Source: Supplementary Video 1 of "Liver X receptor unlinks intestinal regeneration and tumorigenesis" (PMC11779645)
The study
The authors ask what the liver X receptor (LXR), a nuclear receptor that controls cholesterol balance, does in the mouse intestinal lining after damage and in tumours. They use mice, tissue sections and organoids grown from intestinal crypts, with or without the LXR agonist GW3965.

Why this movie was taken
It is the vehicle (DMSO) condition in complete ENR medium (EGF, Noggin, R-spondin) of a replating test; companion movies show medium without EGF, with DMSO or GW3965. Wild-type small-intestinal crypts were cultured for 5–7 days, digested to single cells, and 10,000 live cells were reseeded in a 20 µl Matrigel dome. A WNT surrogate and Y-27632 were added for the first 3 days only; medium was changed every 2 days afterwards. Single panel, Incucyte live imaging in transmitted light, no fluorescent marker. One image every 6 h to day 6; clock at lower right. Scale bar 1.70 mm; field 7.23 x 5.65 mm.

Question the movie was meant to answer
What becomes of the reseeded single cells over six days in this control medium, in number, size and shape?

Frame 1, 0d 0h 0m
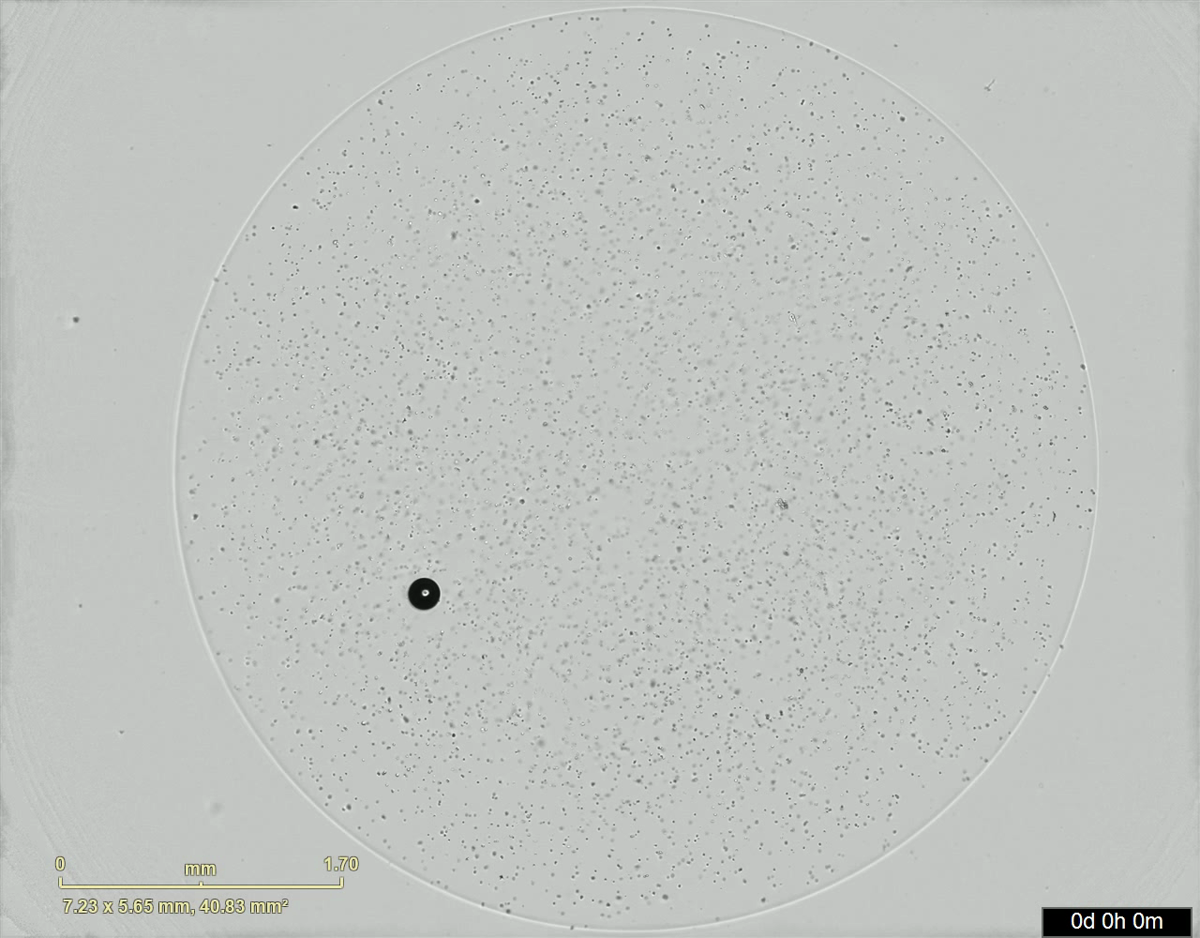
These are epithelial cells from mouse small-intestinal crypts, stripped of their neighbours and held in a Matrigel dome that stands in for the basement membrane. In the intact crypt, LGR5+ stem cells divide under WNT and EGF signals, partly supplied by adjacent Paneth cells, while BMP drives differentiation higher up. ENR medium replaces this niche: EGF promotes proliferation, R-spondin amplifies WNT signalling and Noggin blocks BMP. Digestion removes the Paneth cell contacts and exposes cells to anoikis, so the WNT surrogate and the ROCK inhibitor Y-27632 support them for the first three days. The test asks which cells can rebuild an epithelium alone; from other work, only a small minority of them do, first forming a closed cyst and then breaking symmetry to make Paneth cells and budding crypts.

At time zero the cells are dispersed through the gel as thousands of small, separate bodies, some sharp and others blurred because they lie at different depths. A few small clumps suggest incomplete dissociation or debris, so not every later organoid need be clonal. No cyst or lumen is visible. Without a marker, stem cells, differentiated cells and dying cells cannot be told apart; only later growth will reveal which were competent.

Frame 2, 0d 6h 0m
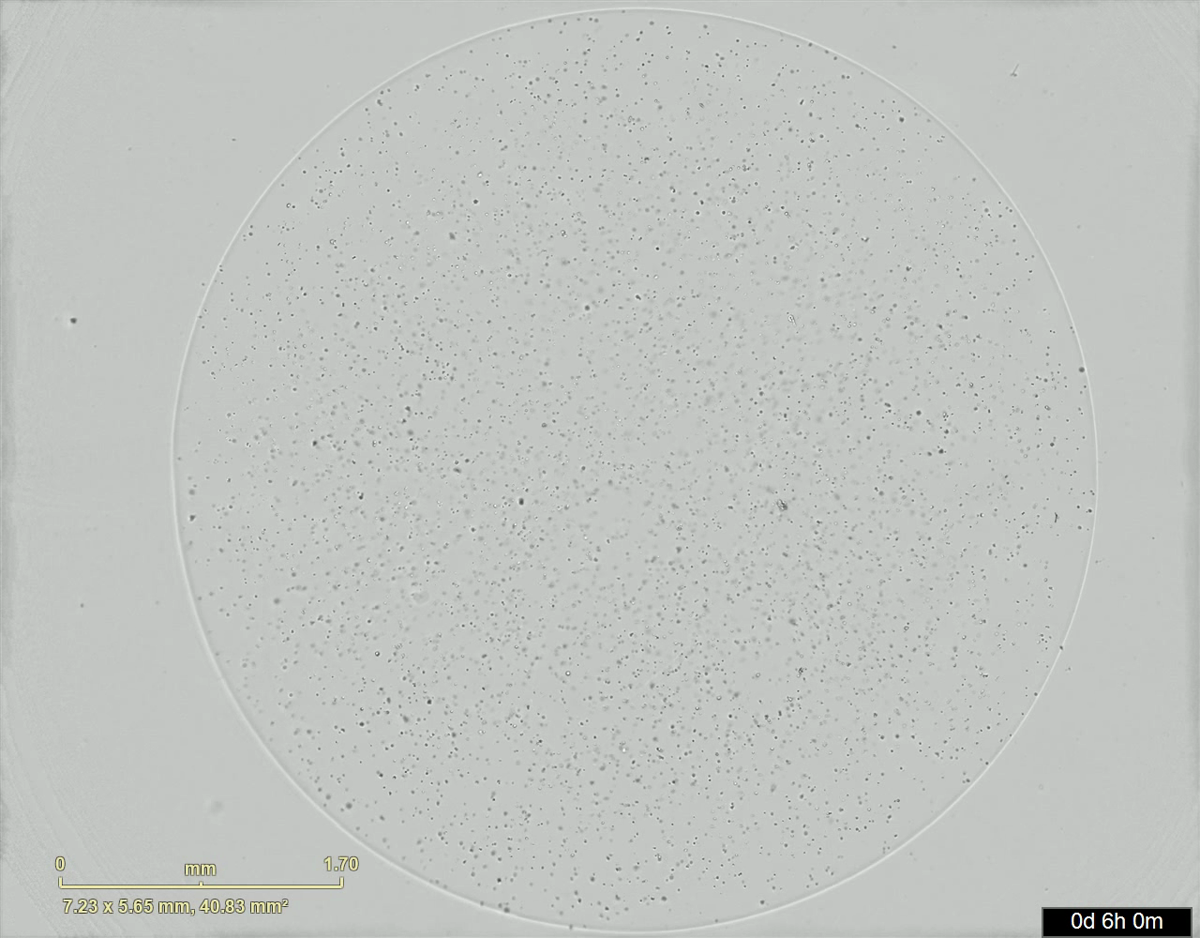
The cells have not visibly begun to rebuild an epithelium. They are still small, separate bodies scattered at about the same density, with no new clusters, cysts or lumens. The round dark body that vanished was probably an air bubble, so its loss is not a cell event. Small differences in how sharp individual cells look are within what a shift of gel or focus would produce.

A quiet first six hours fits the biology. From other work, crypt progenitors take roughly half a day to a day per cycle, so even a competent cell would barely have had time to divide. Survival is probably being decided now: integrins engaging laminin in the Matrigel, and Y-27632 restraining the actomyosin contraction and blebbing that follow loss of neighbours, while WNT surrogate and EGF support cell-cycle re-entry. Cells that remain in place are not necessarily alive, because the gel also traps dying cells and their remnants.

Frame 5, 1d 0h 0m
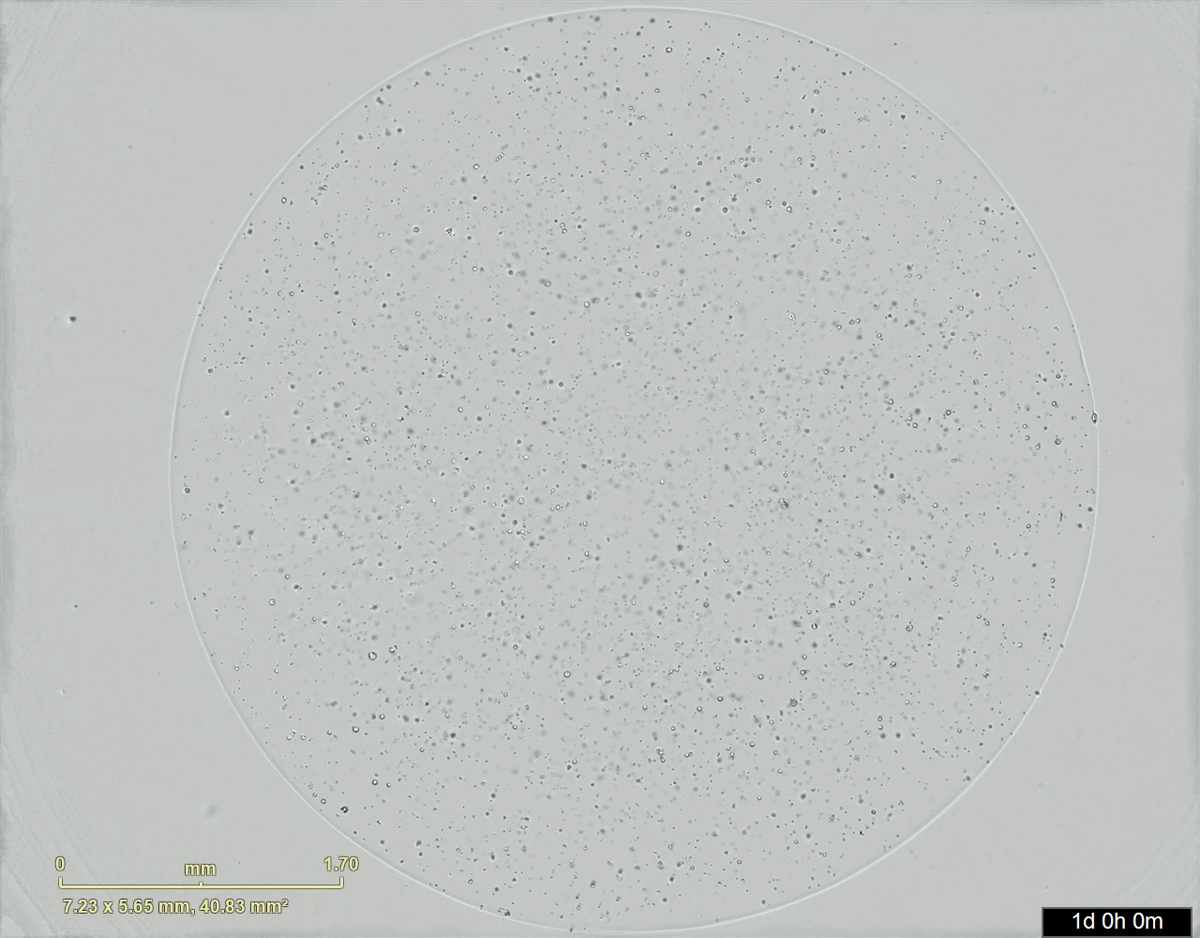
A subset of cells has begun rebuilding an epithelium. Between about 12 and 18 h, scattered bodies across the dome start to enlarge and round up, and by 24 h more have a dark rim around a paler centre. They are roughly 30–40 µm across, while most of their neighbours remain small dots. The change persists and spreads over successive frames, so focus alone is unlikely to explain it.

One or two divisions would enlarge a solid cell cluster only modestly, so growth of individual cells or early lumen swelling probably contributes. In other epithelial cysts, cells turn their apical faces inward and secrete ions, drawing in water. The pale centres would suit such a lumen, but a refractile sphere can look similar at this resolution.

The split between enlarging and static bodies is the first visible sign of unequal competence. The small ones may be differentiated, dying or simply slower; their persistence does not show which. No buds are visible.

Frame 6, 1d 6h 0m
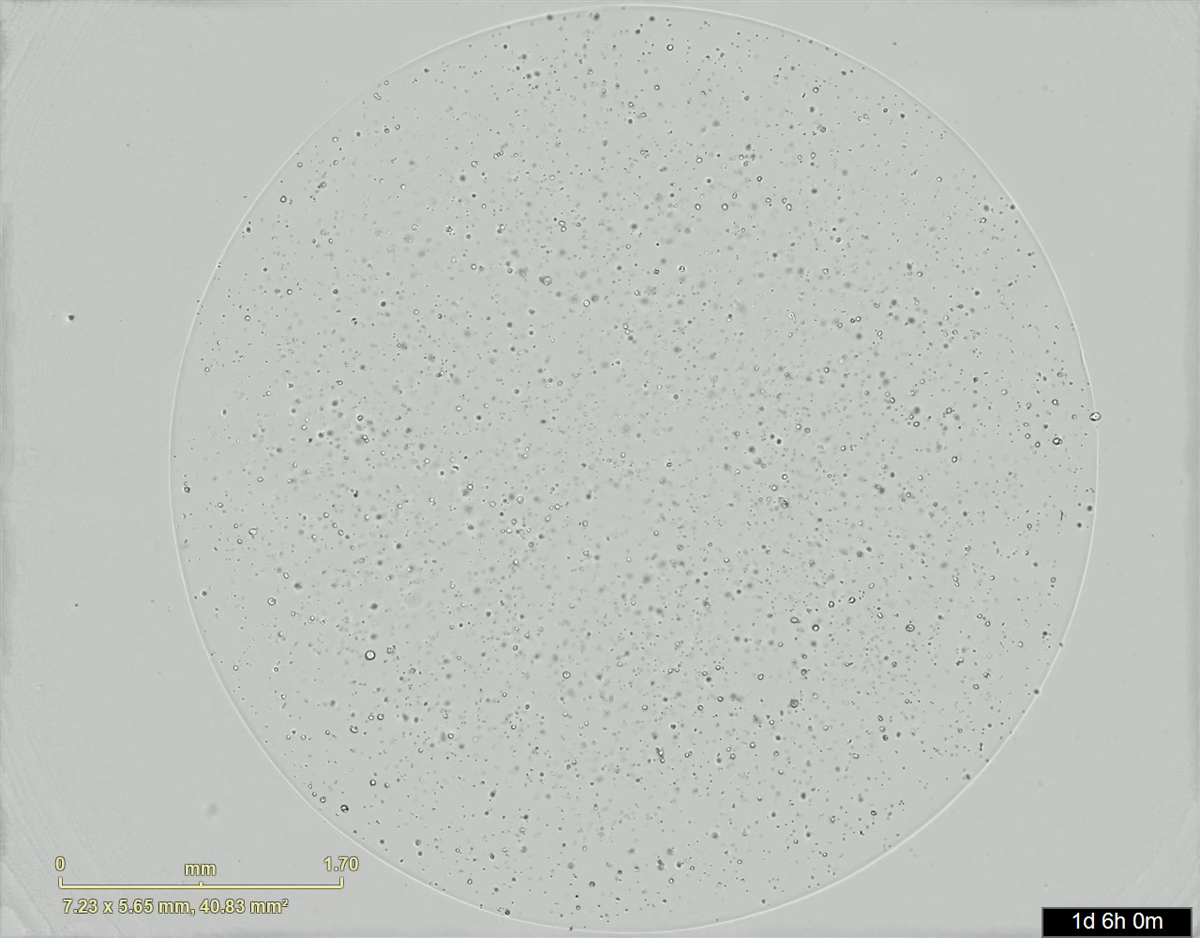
The competent minority keeps growing into what now look like small hollow cysts. Bodies that were already enlarging at 24 h can be found in the same places, larger and with a sharper dark rim around a paler centre. More of their neighbours have joined them, so recruitment is staggered. The bigger ones now measure roughly 45–60 µm across. They enlarge where they sit, with no obvious merging, which favours local growth over aggregation.

The larger bodies typically gain about 15% in diameter over these 6 h, and the fastest about 25–30%, so volume rises between about one and a half and twofold. Division with cell growth could supply much of the slower end. The faster end outpaces usual crypt cycle times, so early lumen swelling, probably by ion and water secretion into a sealed apical space, likely contributes there. Focus could still exaggerate the rims.

Most bodies remain small dots, whether dead, differentiated or merely late. The cysts are round and unbudded, as expected with WNT surrogate still present throughout.

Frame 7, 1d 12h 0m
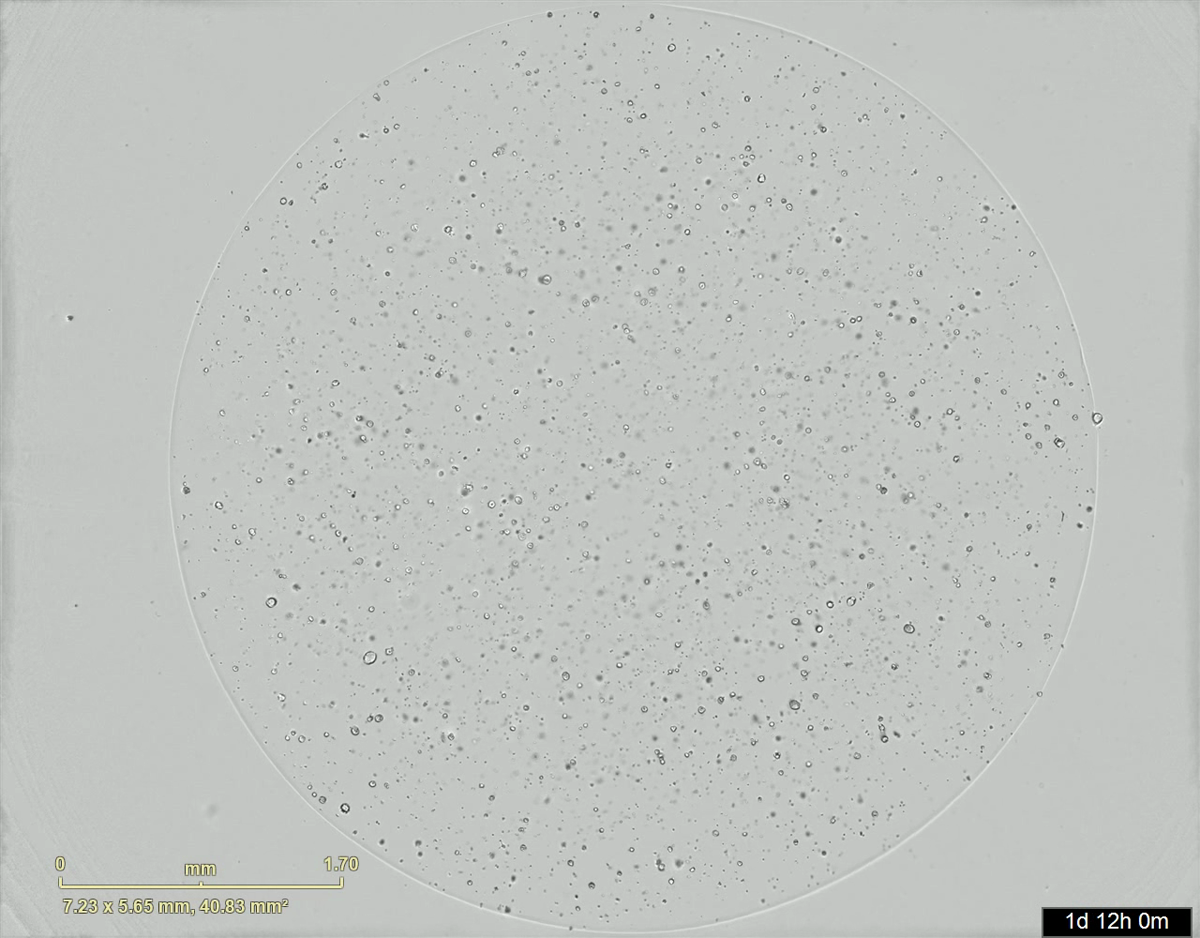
The founder cells that restarted growth are enlarging their cysts, but at unequal rates. Cysts that now reach 50 µm or more typically gained about a fifth in diameter in 6 h, and the fastest nearly 40%, while sharply focused neighbours a few cell widths away barely change. The largest in the dome is now about 80 µm across. Because neighbours at similar focus diverge, a focus shift cannot explain the growth, and differences in the shared medium are an unlikely cause. The cysts probably differ in how early they began dividing, how many cells they contain and whether their lumen is sealed and filling.

More small bodies now show a dark rim and pale centre, so late starters are still joining. The growing cysts stay in place and show no clear merging. The wider, paler interiors of the largest favour a fluid-filled lumen over a solid ball, though their walls are not resolved into cells. Thousands of dots remain static, and no cyst has budded.

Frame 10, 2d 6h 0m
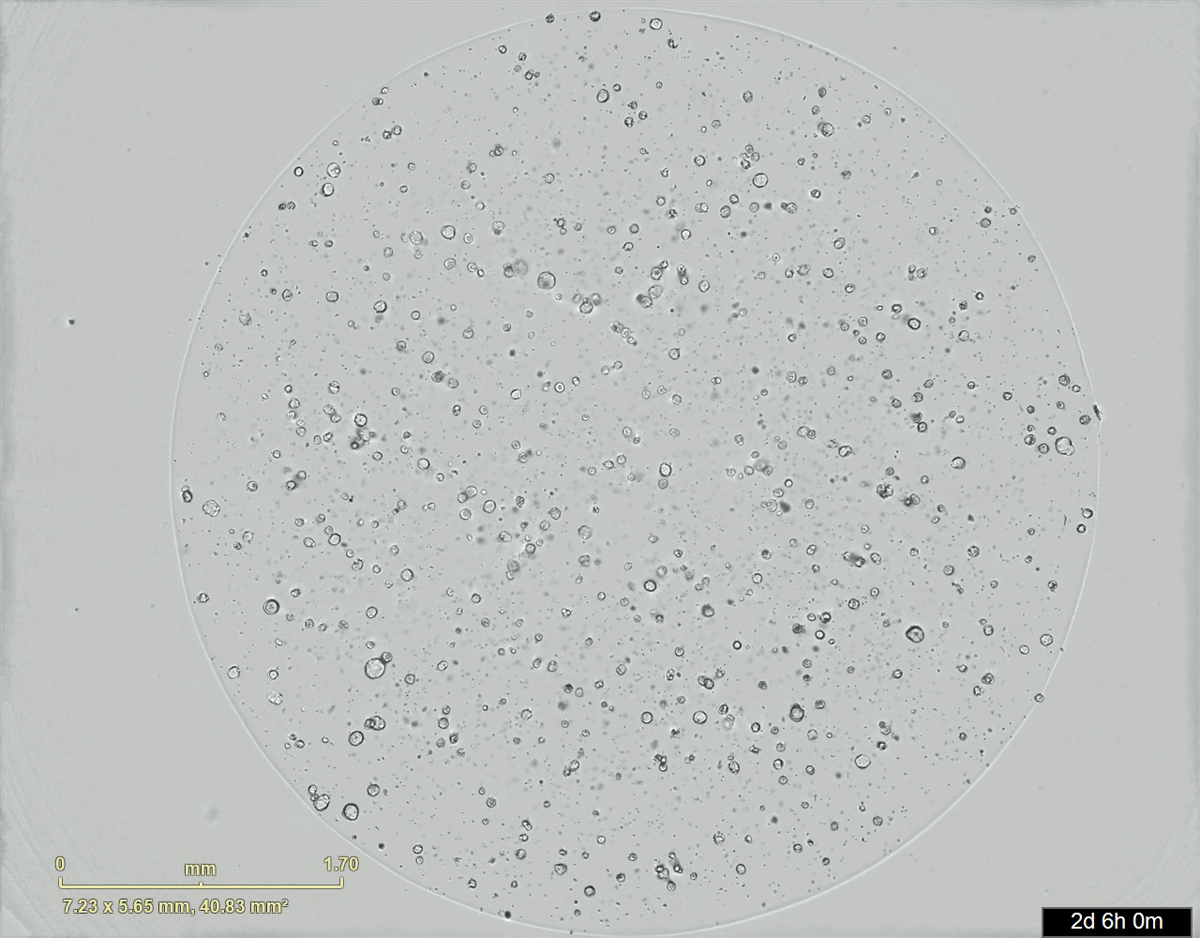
The competent cells have turned the dome into a population of distinct hollow cysts. Over these 18 h, hundreds reach roughly 50–90 µm and the largest goes from about 80 to 130 µm, around a fourfold gain in volume. Growth across the population is modest to 1d 18h, then clearest by 2d 0h and continuing. Several larger cysts now have a thick, uneven wall around a pale centre, as expected of an epithelium enclosing a lumen, probably enlarged by division and fluid secretion together.

Enlargement is not always one-way. One cyst swells into a pale, thin-walled sphere of about 80 µm by 1d 18h, then is dense and only about 60 µm wide at 2d 0h, suggesting its wall leaked and it deflated. By 2d 6h it is still dense but slightly wider, so the leak need not have killed it. A round body at the dome edge also gives way to a dark sliver; it could have collapsed or left the gel.

Some neighbours now touch or overlap in projection, so lobed outlines are not yet evidence of budding. The cysts remain round, with WNT surrogate still present, and many dots are static.

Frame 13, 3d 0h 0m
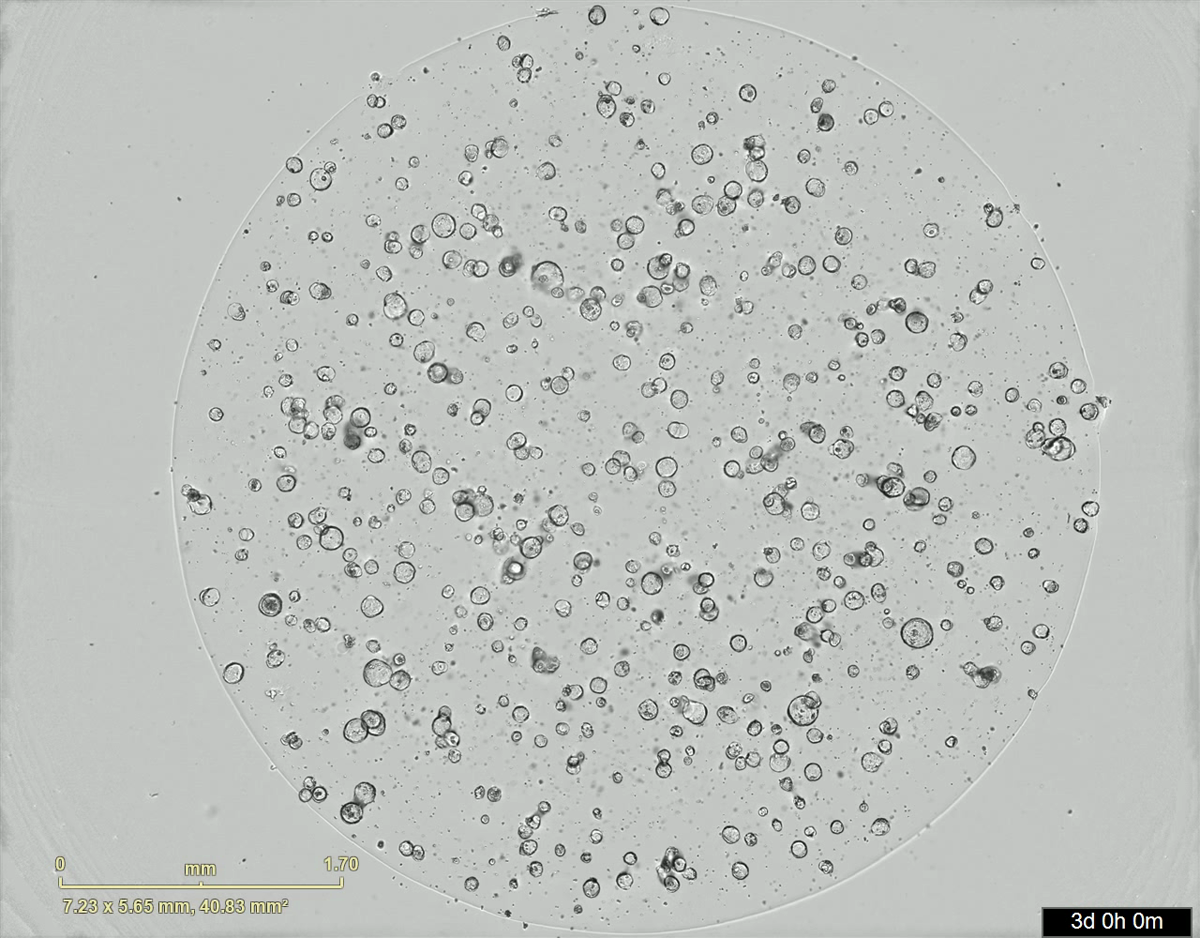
The surviving progenitors now grow mostly as fluid-filled cysts, and this is the fastest expansion so far. Across the dome, typical cysts reach roughly 80–130 µm, and the largest go from about 100 to 190 µm. For typical and large cysts alike, volume rises roughly sevenfold in 18 h, with each step continuing the last. Division alone is unlikely to do that, so lumen filling probably dominates, with new cells and some flattening supplying the larger wall.

Several of the largest cysts now carry dark specks inside their outline. These may be dying cells shed into the lumen, or thicker parts of the wall seen face-on.

Deflation can be reversible. The cyst that deflated at 2d 0h refills, from about 65 to at least 115 µm by 3d 0h, so its wall must have resealed. Near the dome edge another widens to about 160 µm at 2d 18h, then is denser and about 140 µm at 3d 0h, also suggesting a leak. Comparable inflate-and-collapse cycles are known in pancreas organoids [PMC7903752]. A small ragged body nearby instead breaks into fragments. Dark irregular bodies elsewhere may be overlapping, collapsed or out-of-focus cysts.

No clear buds appear, which suits cells held in a high-WNT, symmetric state. Support from WNT surrogate and Y-27632 ends about now, so the coming days test whether the cysts can supply their own niche.

